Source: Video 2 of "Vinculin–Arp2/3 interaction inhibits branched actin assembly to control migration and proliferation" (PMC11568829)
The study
Vinculin is a cell adhesion protein whose linker, between its head and tail, binds the Arp2/3 complex, which nucleates branched actin. The authors test what this interaction does in MCF10A cells, a non-transformed human mammary epithelial line.

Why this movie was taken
It compares actin dynamics in membrane protrusions at the cell edge. Three panels, left to right: Ctrl (control MCF10A cells; the label does not say which control line), Linker (stable expression of the GFP-tagged wild-type vinculin linker, amino acids 811-881) and Linker P878A (same fragment with a point mutation that impairs Arp2/3 binding). All were transiently transfected with mCherry-actin, shown in greyscale; GFP is not shown. Imaging is TIRF-SIM, near the fibronectin-coated glass. The yellow boxes are drawn on the movie and mark the region used for kymographs. Frames are 2 s apart; the printed clock runs from 0 to 60 s. Scale bar 1 µm.

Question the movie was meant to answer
Does expressing the vinculin linker, with or without the mutation, alter the movement of the cell edge and of the actin behind it?

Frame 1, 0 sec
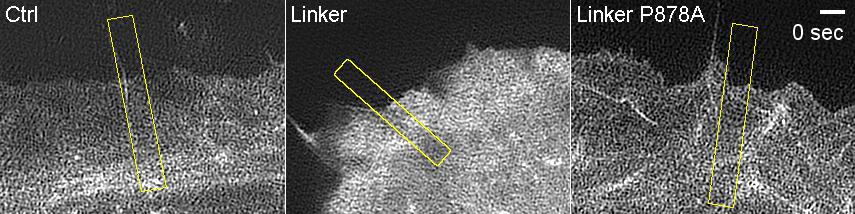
These are the spread margins of three mammary epithelial cells, where actin polymerisation pushes the membrane out over fibronectin. In such protrusions, Arp2/3 normally builds branched filaments against the membrane. Membrane resistance and myosin drive the network rearward, while integrin adhesions, with vinculin linking them to actin, can grip that flow and let growth become advance. The linker fragment carries vinculin's Arp2/3-binding site without its head or tail, so it could occupy Arp2/3, displace it from adhesions or change its activity. P878A tests whether any effect needs that binding.

At this moment the control cell holds a broad, fairly even front, with a band of denser actin roughly parallel to the edge several micrometres back, probably contractile bundles or arcs of the lamella. The linker cell has a lobed margin filled with dense actin almost to the edge, and its side lobe carries a fainter fringe that is either thin or lifted out of the TIRF field. The P878A cell has a scalloped front, a filopodium-like spike and oblique internal bundles. Transient mCherry-actin expression varies between cells, so brightness cannot rank their actin content, and the finest mesh may be reconstruction noise. One frame cannot show which edges are advancing.

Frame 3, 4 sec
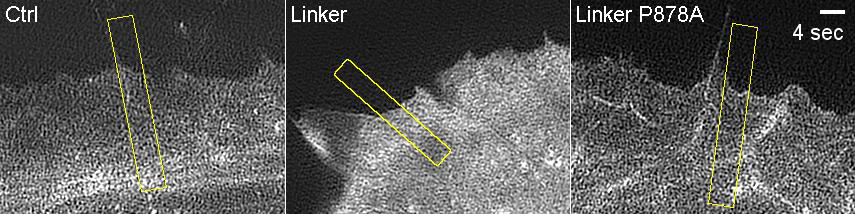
The linker cell is remodelling fastest, and unevenly around its margin. In its side lobe, the faint fringe has become a clearly bounded sheet between the dense cell body and a peripheral actin rib, which thickens and brightens steadily over 4 s. The dense actin's own border draws back toward the body, so this need not be simple growth: the membrane may be lifting or folding, with the rib a bundle or a ruffle fold brought closer to the glass. Elsewhere the far side of its main lobe pushes out a few tenths of a micrometre and grows a spike while the near shoulder recedes. At the kymograph site the edge slips back by about 0.2 µm.

The control front pushes out small peaks, including one that carries the kymograph edge forward by nearly 0.4 µm, at about 5 µm/min, probably a local polymerisation burst. The P878A front slips back slightly, by 0.1–0.2 µm at its kymograph site, and the skirt of membrane at its filopodium base draws in as the filopodium tilts. One thin internal bundle fades into fragments and shortens. Four seconds cannot yet separate a linker effect from ordinary protrusion cycles.

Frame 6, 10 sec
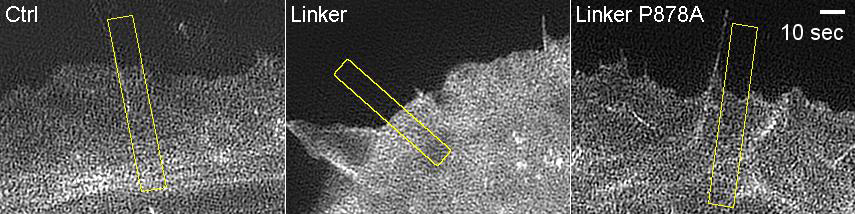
The linker cell keeps reshaping its side lobe by sideways movement more than by simple outgrowth. The peripheral actin rib swings outward by a few tenths of a micrometre while the opposite edge of the sheet draws in, and its brightest stretch shifts by about a micrometre toward the cell body in 6 s. That outpaces lamellipodial retrograde flow in other cells (0.5–7 µm/min; PMC2535565), so it is more likely a travelling fold, or successive parts of the rib nearing the glass, than filaments carried rearward. Below the rib, the dense body margin spreads outward. Elsewhere a jagged shoulder recedes and smooths, while the distant spike lengthens by about 0.6 µm, probably by tip polymerisation of bundled actin.

The control front builds a small shoulder beside the kymograph region while neighbouring stretches slip back, and its kymograph edge holds most of its early gain. The linker and P878A kymograph edges both retreat by roughly another 0.25 µm, so rearward pull is outrunning assembly there. In the P878A cell the thin internal bundle keeps dimming and shortening as it drifts away from the edge, as a filament bundle would if it disassembled while carried by slow rearward flow, although lifting out of the TIRF field could add to the fading. Brief microspikes appear along this front while its filopodium persists.

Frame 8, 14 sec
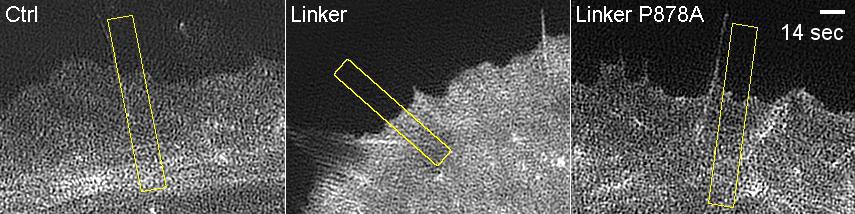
The linker cell's side lobe is collapsing as a discrete sheet. Within 2 s its peripheral rib breaks up and its outer tip fades, leaving bright actin mainly near the body. Meanwhile, the dense actin below it spreads outward by up to about 1 µm and fills much of the space. This is too fast for ordinary lamellipodial polymerisation, so membrane and cortex that already held actin probably settled towards the glass while the sheet lifted or folded. That supports the travelling-fold reading, although rapid rib disassembly may contribute. The late stripes in this lobe are probably reconstruction artefacts from such motion, not filament bundles.

Around the rest of this cell, the shoulder beyond the kymograph region falls back by about half a micrometre while the distant spike largely holds its length. The control's rounded bulge beside its kymograph region still creeps forward, but the kymograph edge itself loses about 0.3 µm of its earlier gain, so growth and retreat sit side by side along one front. The P878A filopodium persists while its thin internal bundle shrinks to a short remnant. The linker and P878A kymograph edges slip back by less than 0.1 µm more, and the side-lobe collapse alone cannot establish a linker effect.

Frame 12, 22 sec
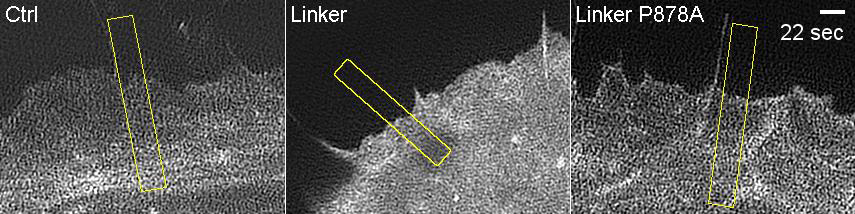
The linker cell has replaced its collapsing sheet with a more continuous, actin-filled margin. In the corner beside the kymograph region, the edge dips briefly, refills, then stays near its starting line, while the surviving inner part of the rib moves about 0.7 µm inward over 8 s and becomes diffuse. The rib's break-up was therefore only partial. Its inward drift, at about 5 µm/min, now fits fast retrograde flow balanced by new assembly at the membrane, although a relaxing fold could look similar. The outer lobe narrows to a tapered, curved process, probably a filopodium or retraction fibre left as the sheet withdrew. The stripes are gone, supporting an artefact, and the dense border below draws back again by half a micrometre or more, so its spreading was short-lived.

The control bulge flattens, its kymograph edge slips back about 0.2 µm, and a thin filopodium-like process appears further along and fades. In the P878A cell, the thin internal bundle drifts rearward by about 0.3 µm and sinks into the background, at a pace near 2 µm/min that suggests slow retrograde flow. Microspikes join into a small peak and the filopodium's inner root fades, while its shaft persists. The linker kymograph edge slips by about 0.1 µm and the mutant's holds.

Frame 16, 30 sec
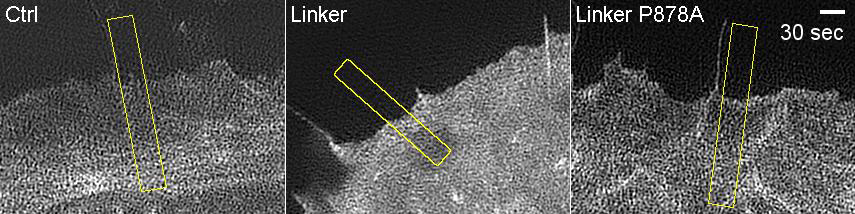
The control front is now trading retreat for local advance. Its earlier bulge gives back roughly half a micrometre over 8 s, while further along the thin process becomes distinct again and the neighbouring edge rises beside it by most of a micrometre, mainly by 26 s, then broadens. Branched actin probably fills membrane next to a bundle, although the process could instead be a fold.

The linker cell's kymograph edge stays within 0.1 µm, yet the network behind it is moving: a gap in the actin slides rearward by about 0.3 µm between 26 and 30 s, at nearly 5 µm/min. New assembly at the membrane is therefore probably cancelled by retrograde flow, instead of the edge being idle. Its main lobe flattens gradually, and the remaining rib merges into the margin. Its tapered process straightens above a brighter base, as a tensed retraction fibre might. Actin patches, one forming a pointed tip, appear beyond the dense border, probably where cortex touches down.

In the P878A cell, a notch fills by about 0.6 µm within 2 s and largely persists. That is fast for polymerisation alone, so membrane settling probably contributes. Its microspike peak broadens while the adjacent trough deepens, so P878A is not a static edge, although its kymograph edge slips by only about 0.1 µm.

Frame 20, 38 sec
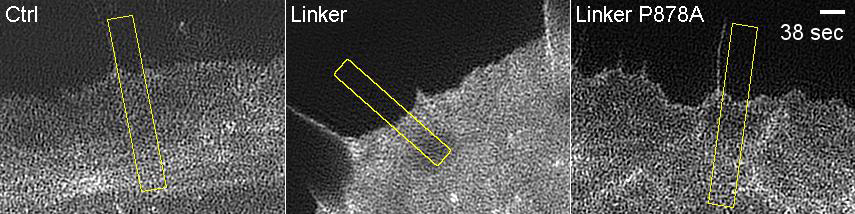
The control cell is now spreading its protrusion sideways: the earlier peak hardly grows, but the edge on its far flank climbs by about 0.7 µm over 8 s until both are level. The front inside the kymograph region also turns from retreat to advance, gaining about 0.4 µm in a steady climb, while the stretch on its other side retreats by roughly half a micrometre. Branched assembly has probably shifted along the membrane, although membrane settling could add to the gain.

The linker cell does opposite things at its two ends. Its far lobe surges outward beyond the distant spike, by about 0.7–1 µm, mostly after 32 s, so the margin fills in alongside the spike; at up to 10 µm/min, cortex touching down probably adds to polymerisation. Meanwhile it keeps withdrawing around its tapered process: the bright base draws inward while the shaft stays attached, straight and more continuous, favouring a tensed retraction fibre over a growing filopodium. The kymograph edge and the spike beside it largely hold.

The P878A peak flattens into a shoulder bearing two microspikes, probably small actin bundles, while its filopodium persists. Its kymograph edge holds, and its far flank begins to slip back.

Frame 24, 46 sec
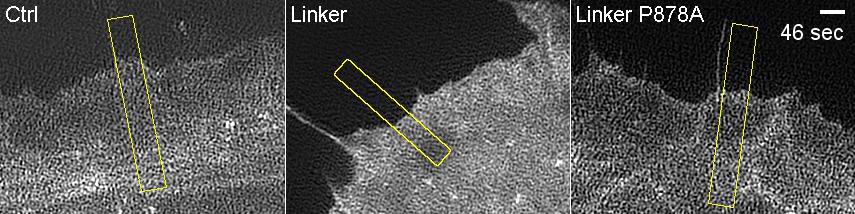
The control cell has made protrusion broader: its kymograph edge gains roughly another 0.6 µm by 44 s, at about 6 µm/min, and then levels off. The shoulder beside it recovers up to about half a micrometre, while the far flank climbs almost 1 µm. Branched assembly probably drives these renewed bursts, so the preceding gain was not a passing flicker.

The linker cell's kymograph edge still hardly moves, and the spike beside it shrinks into the margin. Yet its far lobe spreads fast, now spilling sideways past the distant rib-like process by more than 1 µm, much of it by 42 s. That again suggests cortex settling or a ruffle unfolding, with polymerisation adding to it. The linker therefore does not abolish protrusion everywhere.

The P878A margin divides its behaviour: the flank beyond a persistent peak retreats steadily by nearly 1 µm, at 6–7 µm/min, as rearward flow or contraction could produce once assembly falters. Its other end rises into a new peak, and from 40 s its kymograph edge advances too, by about 0.35 µm. The mutant cell can therefore protrude at the chosen site as well, more slowly than the control does here.

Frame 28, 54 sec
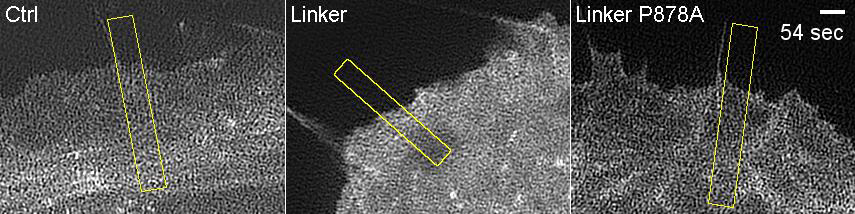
The control cell now spreads its protrusion along the front instead of pushing one point farther. Its shoulder beside the kymograph region climbs almost 1 µm, while the kymograph edge steadily gives back about 0.3 µm. Arp2/3-driven assembly has probably shifted to neighbouring membrane. Its far flank thins and loses its sharp border as a faint rib comes into view beyond it from 50 s, so membrane there is probably lifting or folding.

The linker cell fills the concavity beneath its tapered process, and its far lobe extends sideways by over 1 µm. Meanwhile that lobe's outer border draws inward with a thin process attached, suggesting sheet reshaping with cortex settling rather than simple outgrowth. Its kymograph edge finally advances by about 0.45 µm, mostly between 48 and 52 s, at close to 5 µm/min, so its long stillness was not a fixed block.

In the P878A cell, the far flank falls back by about another 0.4 µm while its other end raises several spiked peaks, probably bundles within growing membrane, and the adjacent trough partly fills. Its kymograph edge gains another 0.2 µm by 50 s, reaching its original line, then gives most of that back; the filopodium persists.

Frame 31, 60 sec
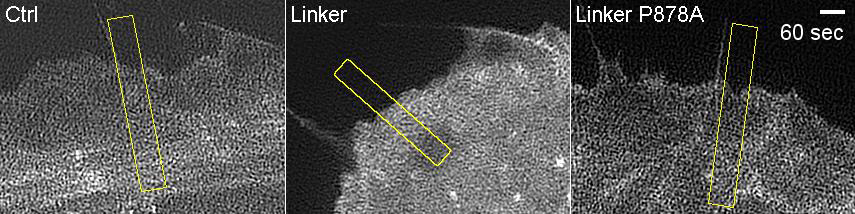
The linker cell rebuilds a thin sheet bordered by an actin rib, much like the one that collapsed earlier. The faint sheet fills sideways beneath the rib while the dense margin below also pushes into the concavity. Because the rib lights up along its length within seconds, a ruffle is probably unfolding or touching down, with polymerisation adding to it. Its tapered process dims but stays attached, and its kymograph edge advances another 0.2 µm.

The control cell forms a similar sheet: its far flank climbs about 1 µm and fills in up to the thin rib, leaving a dimmer patch behind it. Its near shoulder also advances while the stretch between them sags. Ruffling of this kind is therefore not peculiar to the linker cell.

In the P878A cell, the spiked peaks shrink and leave a thin, probably tensed process; neighbouring troughs partly fill, the far flank stops retreating, and the kymograph edge slips slightly.

Over the minute, no kymograph edge was still: the control's swung through about 1.1 µm, while the linker's and mutant's fell back 0.6–0.7 µm and returned close to their starting lines. Behind them, actin flowed rearward at roughly 3 µm/min in the control, 3–4 in the linker cell and 1 in the P878A cell, the linker estimate being the least certain. Single cells cannot assign these differences to Arp2/3 binding.

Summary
Branched actin assembly normally pushes the membrane outward while rearward flow and contraction draw it back, so local edge movement reflects their balance. The control cell kept a lamella-like actin band behind a front that shifted between small bulges; its kymograph edge gained 0.4 µm by 8 s, lost about 0.6 µm by 30 s, gained about 1 µm by 44 s and then gave back nearly half. The linker cell reshaped most abruptly. Its rib-bordered side sheet broke up around 14 s, leaving a probably tensed process; its far lobe surged beyond a spike from 32 s, and a similar sheet formed there by 60 s. Its kymograph edge fell back about 0.7 µm by 20 s, stayed there until 46 s, then recovered most of the loss. The P878A cell grew and lost spiked peaks, and one flank retreated between 38 and 50 s. A thin internal bundle drifted rearward and vanished by about 20 s. Its kymograph edge fell back about 0.6 µm, regained its starting line by 48–50 s and slipped slightly. Cortex settling toward the glass probably added to the fastest changes.

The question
The movie answers this only partly. At the kymograph sites the control edge swung farthest (about 1.1 µm), against about 0.7 µm in the linker cell and 0.6 µm in the P878A cell (compare 8, 30, 44 and 60 s), so the mutant does not visibly restore control edge behaviour. Actin just behind the edge flowed rearward at about 3 µm/min in the control, 3–4 in the linker cell and 1 in the P878A cell, slowing deeper inside the control and P878A cells; all lie within lamellipodial rates in other cells (0.5–7 µm/min; PMC2535565). Fast flow behind the linker's stalled edge means it was probably assembling actin without gaining ground, as a slipping clutch would allow, whereas slow flow in the mutant fits firmer grip or slower assembly. Flow also varied along each front (about 0.3–3 µm/min in the control, 0.6–2.4 in P878A), and the linker estimate rests on faint texture. One cell per condition cannot settle dependence on Arp2/3 binding; kymographs from many cells would be needed.

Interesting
First, the linker cell formed rib-bordered sheets twice (10 and 60 s), and the control's far flank made a similar one by 60 s. These may be ruffles folding and touching down, and are not peculiar to the linker. I am moderately confident; a membrane dye with axial super-resolution or lattice light-sheet imaging would separate height change from polymerisation.

Second, control protrusion spread along the edge between 30 and 60 s. Arp2/3 activation may travel laterally through WAVE complex feedback. Confidence is low to moderate, since bursts could be independent. Imaging tagged WAVE and Arp2/3 with edge-velocity maps, with and without CK-666, would test this.

Third, the linker edge stalled from 20 to 46 s over fast-flowing actin, while the P878A edge stalled from about 28 to 38 s over slow flow. The linker may displace Arp2/3 from vinculin at young adhesions and loosen their grip on the network, something P878A should not do; differences in spreading state could look the same. Confidence is low. Speckle imaging of actin with labelled paxillin and Arp2/3, in many cells matched for linker level, would show whether flow speeds up over adhesions that have lost Arp2/3.

